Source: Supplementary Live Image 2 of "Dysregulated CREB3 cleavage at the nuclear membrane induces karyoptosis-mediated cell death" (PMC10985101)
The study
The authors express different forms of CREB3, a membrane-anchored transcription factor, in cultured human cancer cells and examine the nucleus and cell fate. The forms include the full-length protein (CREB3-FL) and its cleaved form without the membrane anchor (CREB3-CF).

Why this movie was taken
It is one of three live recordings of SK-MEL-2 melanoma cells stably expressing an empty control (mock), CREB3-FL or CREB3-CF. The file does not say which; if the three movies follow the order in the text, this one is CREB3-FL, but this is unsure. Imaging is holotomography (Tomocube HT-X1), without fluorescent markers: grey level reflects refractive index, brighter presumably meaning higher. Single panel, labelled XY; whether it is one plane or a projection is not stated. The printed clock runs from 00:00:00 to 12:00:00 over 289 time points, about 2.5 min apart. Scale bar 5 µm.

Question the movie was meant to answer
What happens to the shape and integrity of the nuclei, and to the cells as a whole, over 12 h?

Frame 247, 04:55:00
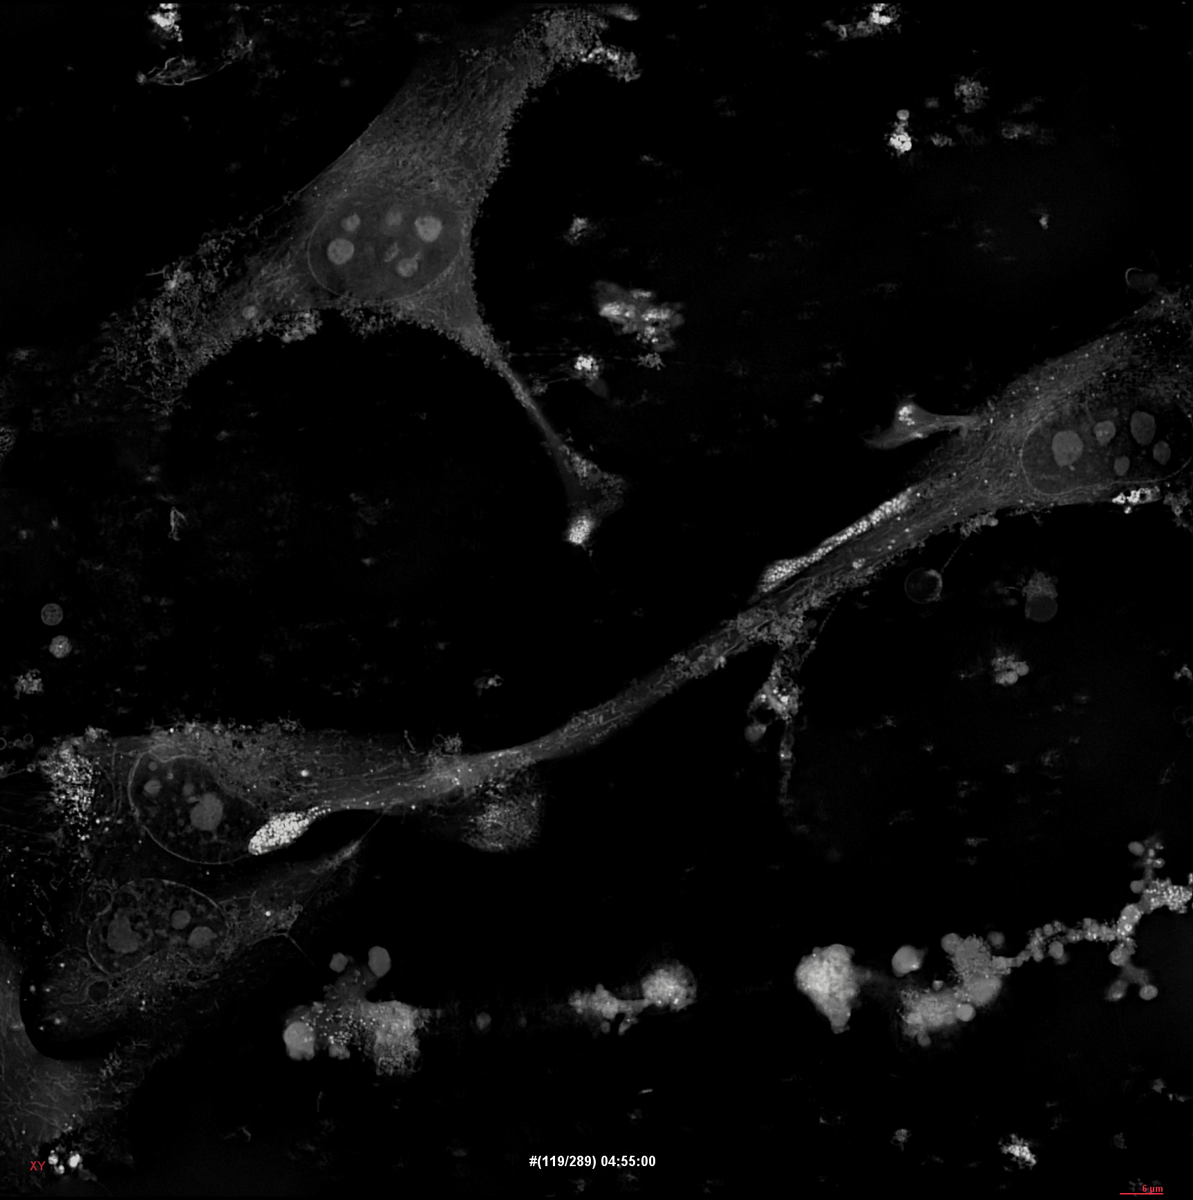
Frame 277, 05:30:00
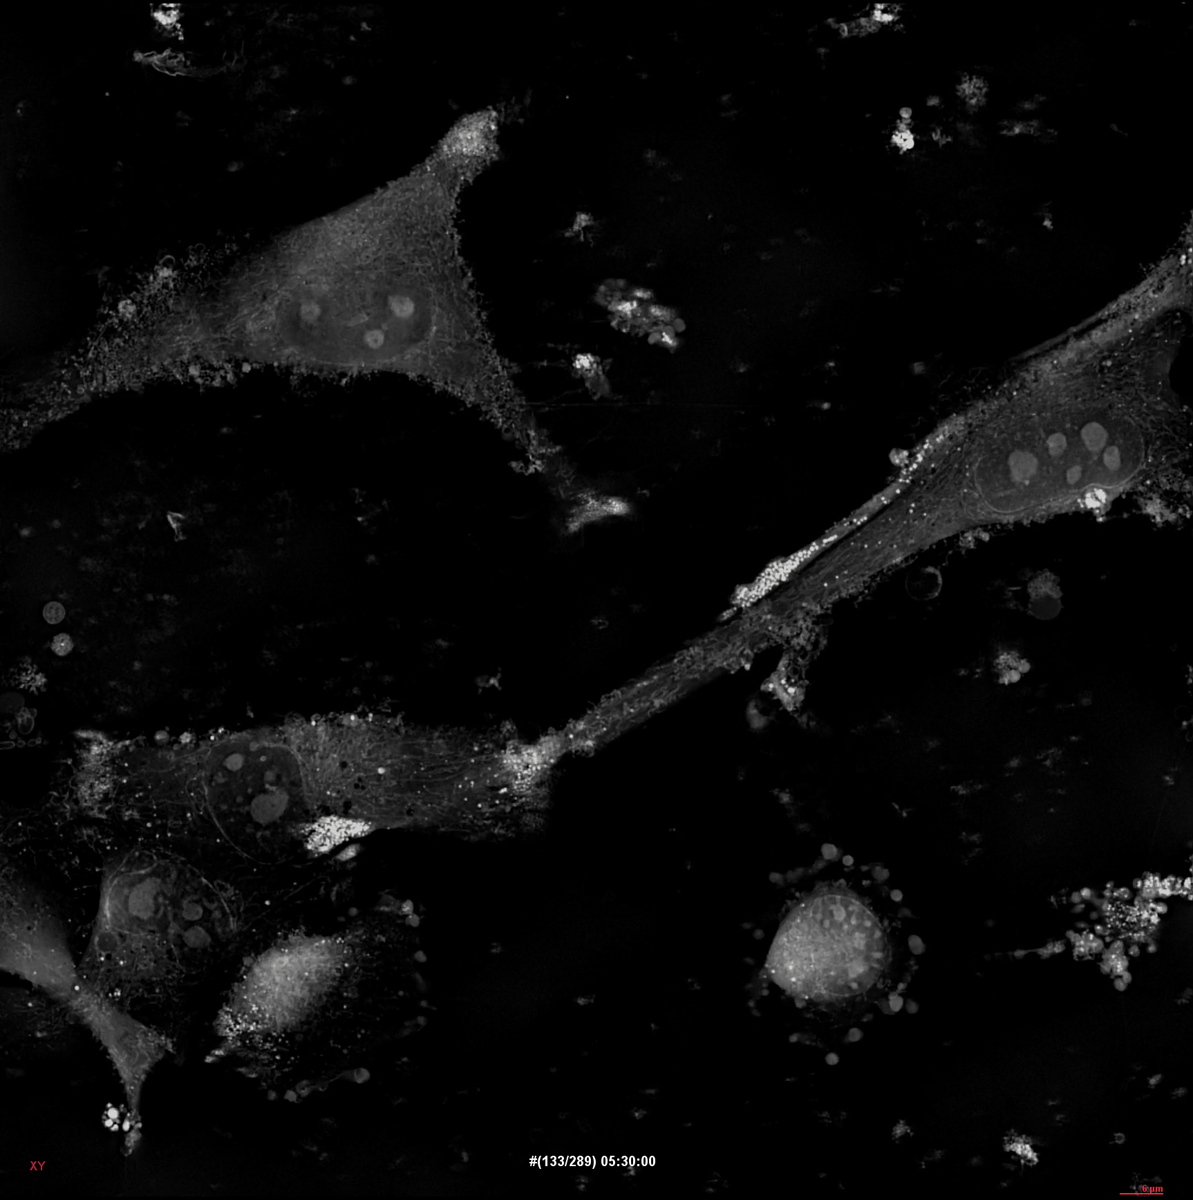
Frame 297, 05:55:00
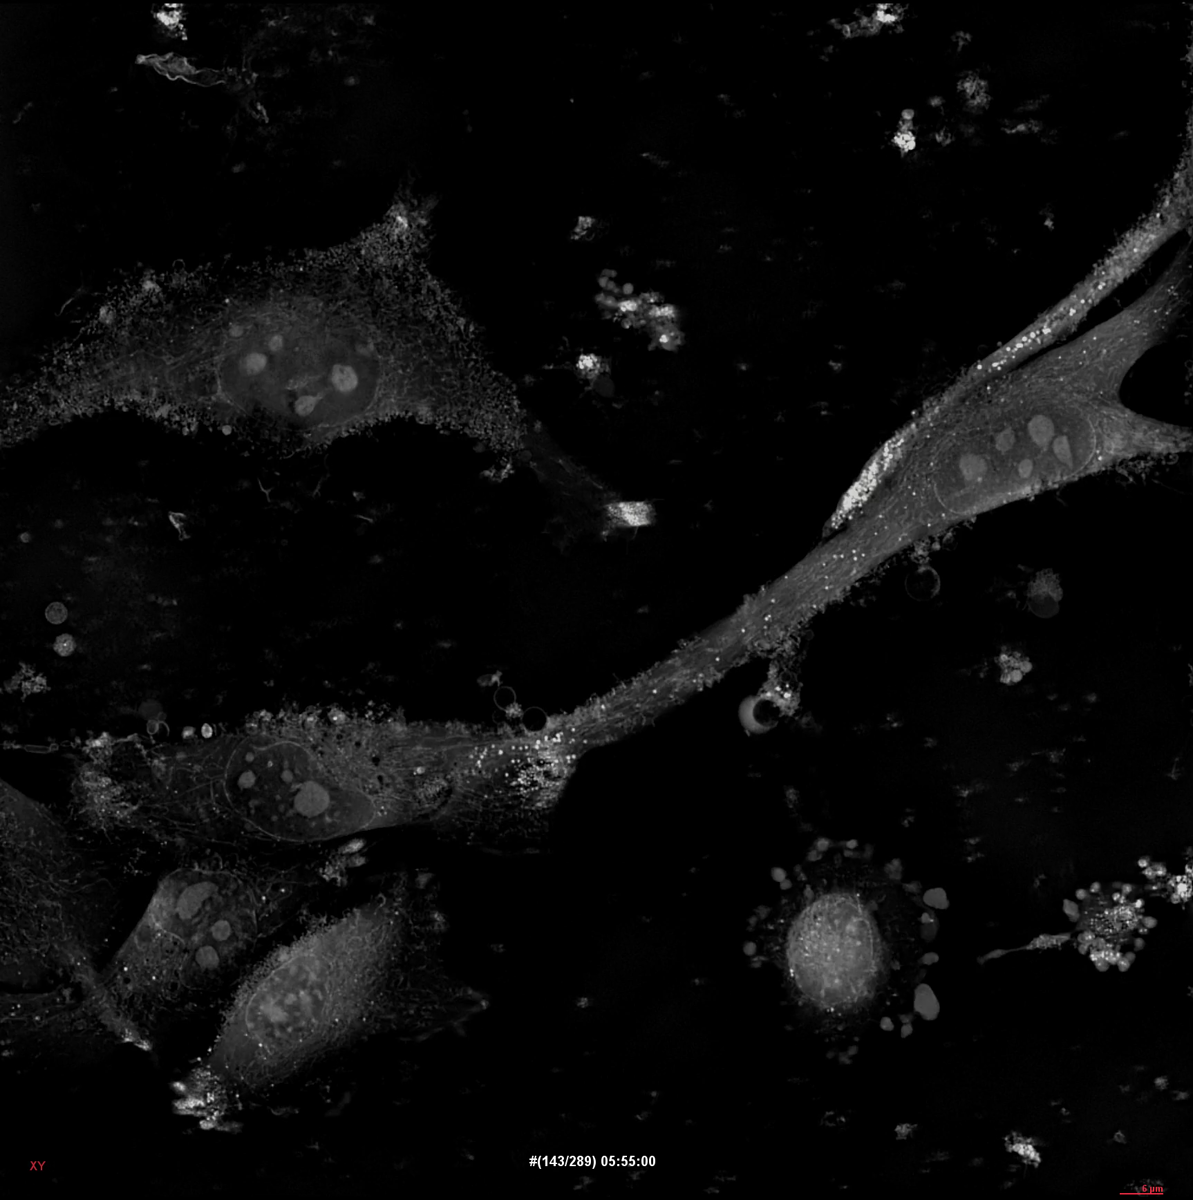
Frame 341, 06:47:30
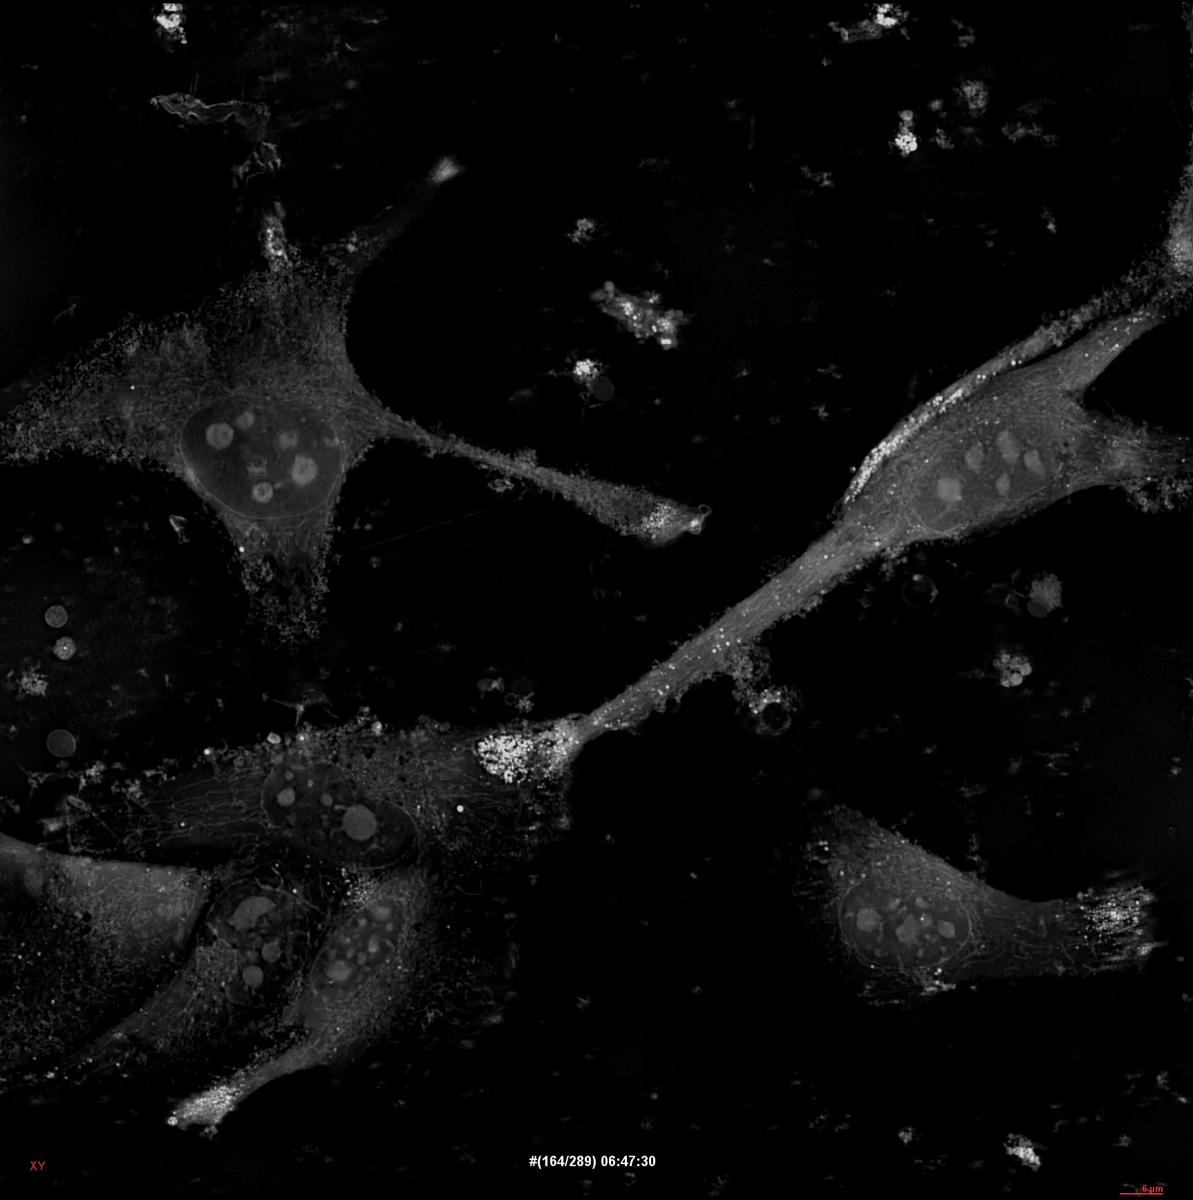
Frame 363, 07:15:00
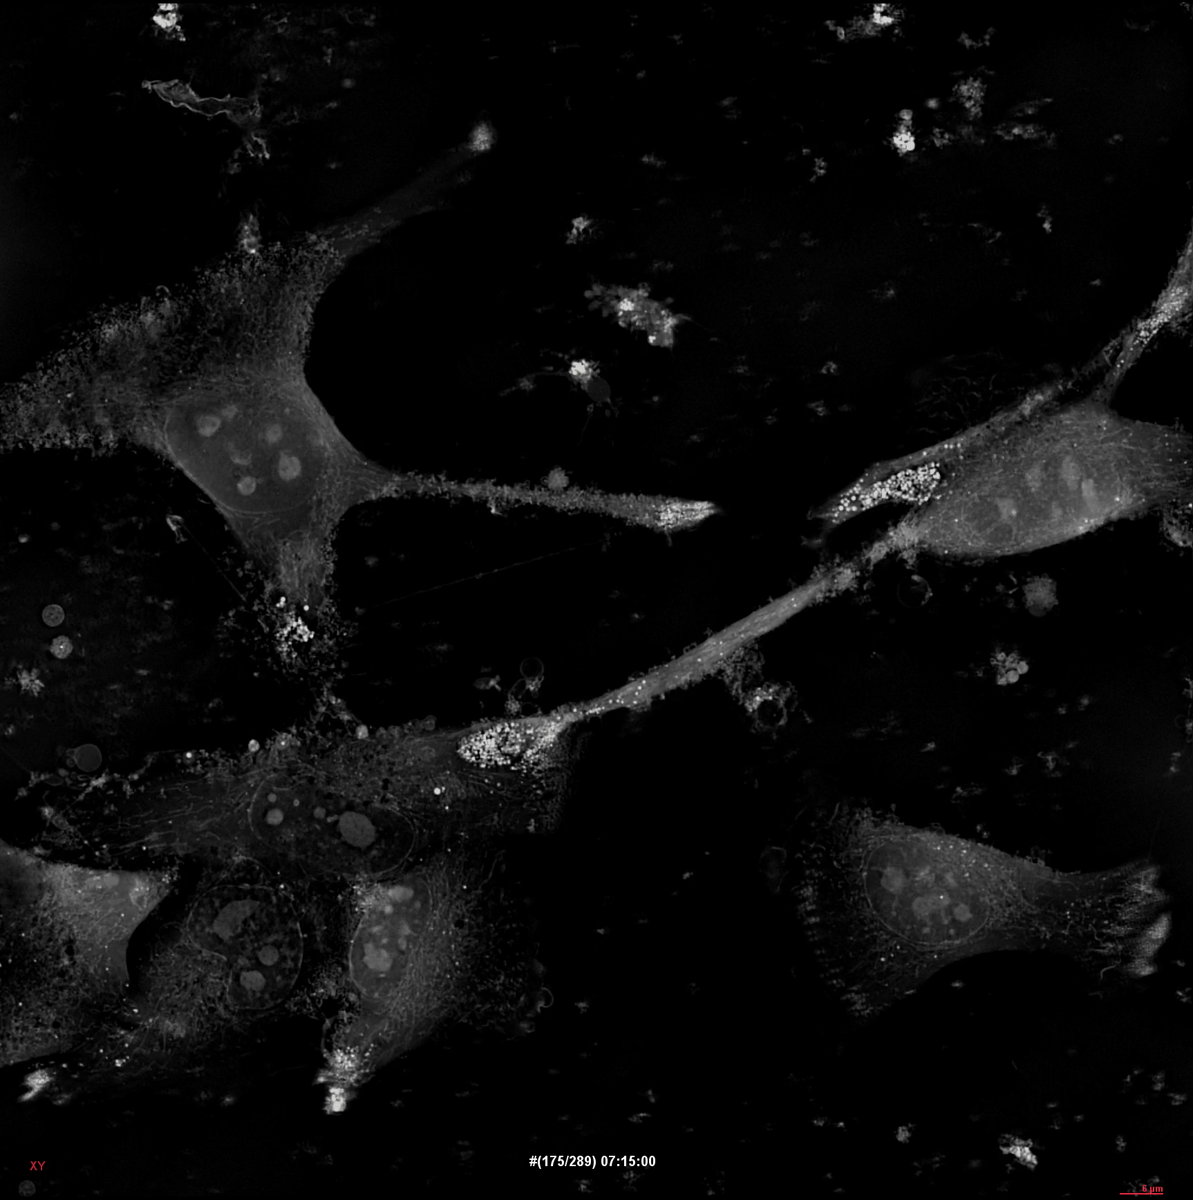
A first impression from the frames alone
Hair-thin, straight, beaded thread spans the gap between cells for hours. The notes do not mention this. A faint line joins the triangular cell's side to the central/upper cells around frames 223 and 257, after their thick strand has separated. A similar straight, dotted line crosses the same gap in close-ups from about frame 359-376 to 530-553, and granule-packed processes change shape beneath or beside it without bending it. It is far thinner than any arm. It could be a retraction fibre left by the parted strand, or a suspended, nanotube-like connection. Beads along it could be cargo, migrasome-like swellings or membrane pearling. Whether the early and late lines are one structure is a guess.

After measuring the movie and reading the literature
Hair-thin beaded tether links two melanoma cells
In one recording, a hair-thin, bead-studded thread stretched between separating melanoma cells for nearly five hours, swung sideways as the cells moved, and its beads drew closer together as it shortened.

What could not be tested comes first. This is one thread, in one movie, in one unlabelled plane at 2.5 min intervals. Its height above the glass, membrane continuity with either cell, cytoskeleton and transport are all unknown.

What is seen is clear. Two melanoma cells are bridged by a thick strand that thins between about frames 137 and 199. Hair-thin lines then appear in the gap at about 217-283, in several orientations. From about frame 317 to 559, nearly five hours, one thread spans the gap. It beats all nearby parallel lines in 112 of 117 time points, and in 0 of 7 afterwards. The fit was optimised on the thread and not on the comparison lines, so the weak stretch at 334-380 is insecure; 381-559 (86 of 86) is not in doubt. Whether the early and late lines are one thread remains a guess, because none is detected around 285-305.

The thread sweeps about 27 um sideways and tilts, while two of three debris patches shift by only about 6 px up to frame 530. A scratch or streak cannot do that. It stays nearly straight, which suggests that it is held near its ends and free between them. Its apparent width is about 0.34 um, probably the resolution limit. A ring-shaped vesicle rides with it from about 471 to 553, judged by eye.

The beads come closer together. The spectral peak falls from 21 to 11 px, but only 44 time points had a strong peak. Median counted spacing falls less, from 16.5 to 12.2 px by 525-541, which matches the loss of visible length (538 to 394 px), and mean spacing changes little. Bead contrast is flat and regularity does not improve. Simple crowding on a shortening tether is therefore the plainest account; progressive pearling is possible. A pixel-grid moire had support from spacing along y, but at matched slope the period follows time, not slope (21 time points).

The mock movie has a strand thinning to a thread, and CREB3-CF has short fibres, so nothing ties the thread to CREB3-FL. The paper does not mention it in the text searched or mark it in Fig. 3e; the supplement identifies the movie. Hours-long nanotubes left by separating cells, and beaded tubes, are known. This is a good label-free example of a known kind.

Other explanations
1. Scratch, stitching or reconstruction streak: rejected (<2%); translates and tilts relative to debris and carries a vesicle.
2. Retraction fibre stuck to the glass along its length: disfavoured (about 10%) by the sideways sweep; a fibre pinned only at its ends stays possible.
3. Open tunnelling nanotube with cargo transport: cannot tell (about 20%). Step-to-step bead-pattern correlation 0.41-0.55 against 0.28-0.38 eight steps apart, no consistent direction; 2.5 min is too slow to follow transport.
4. Pixel-grid moire as cause of the spacing: disfavoured for the trend, not excluded for the faint early pattern (about 15%). For it: spacing measured along y is the steadiest (CV 0.16, against 0.23 along the thread), period vs slope rho -0.80, and the frames carry a 3.6 px resampling pattern. Against it: no phase lock at 4-32 px; at matched slope (21 time points) the period follows time (rho -0.82), not slope (rho 0.16).
5. Progressive pearling from changing tension: about 20%. For: spectral spacing shows a larger fall than length. Against: bead contrast relative to brightness is flat (0.51-0.56), regularity does not improve (spacing CV rises, rho 0.25), and the spectral fall before shortening rests on one window (20.5 to 14.5 px at 445-461), when the left end had already begun to move.
6. Early and late lines are different threads: about 45%.
7. Extracellular polymer or DNA strand: about 10%; not excluded without label.

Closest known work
Nearest opened: PMC13237313, a nanotube review: cell dislodgement is a main way they form, lifetimes minutes to several hours, up to 24 h. Same: thread after separation, hours-long life. Left as new: only a label-free bead-spacing course on one thread.
PMC11035862 (opened): TNT1 40-60 um long, no substrate contact. Same geometry; differs in labels and cell type.
PMC7018976 (opened): modelling of beaded nanotubes and pearling. Same beaded form; no time course of a cell thread in the passages read.
PMC9950420 (opened): swellings at random places on tubes after a tension rise, mobile, and on retraction fibres becoming migrasomes. Same kind of swelling; differs in placement.
PMC11900186 (abstract only): tension-driven bulging of retraction fibres.
PMC5591308 (searched, no matching passage; abstract): nanotubes between breast cancer cells.
PMC8960877 (abstract only): twisting filopodia.

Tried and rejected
Cargo transport by kymograph: interval too long, no consistent direction. Helical coil from alternating beads: transverse spectra only about 2-3 times median. Pixel-grid moire: phase and matched-slope tests. Accordion shortening was rejected in the first draft; on rechecking, counted spacing fits it and it is now preferred. Automatic line count in other movies: hits in nearly all frames, unusable. Checks failed; 17 and 25 were rerun, 7 replaced by a check.

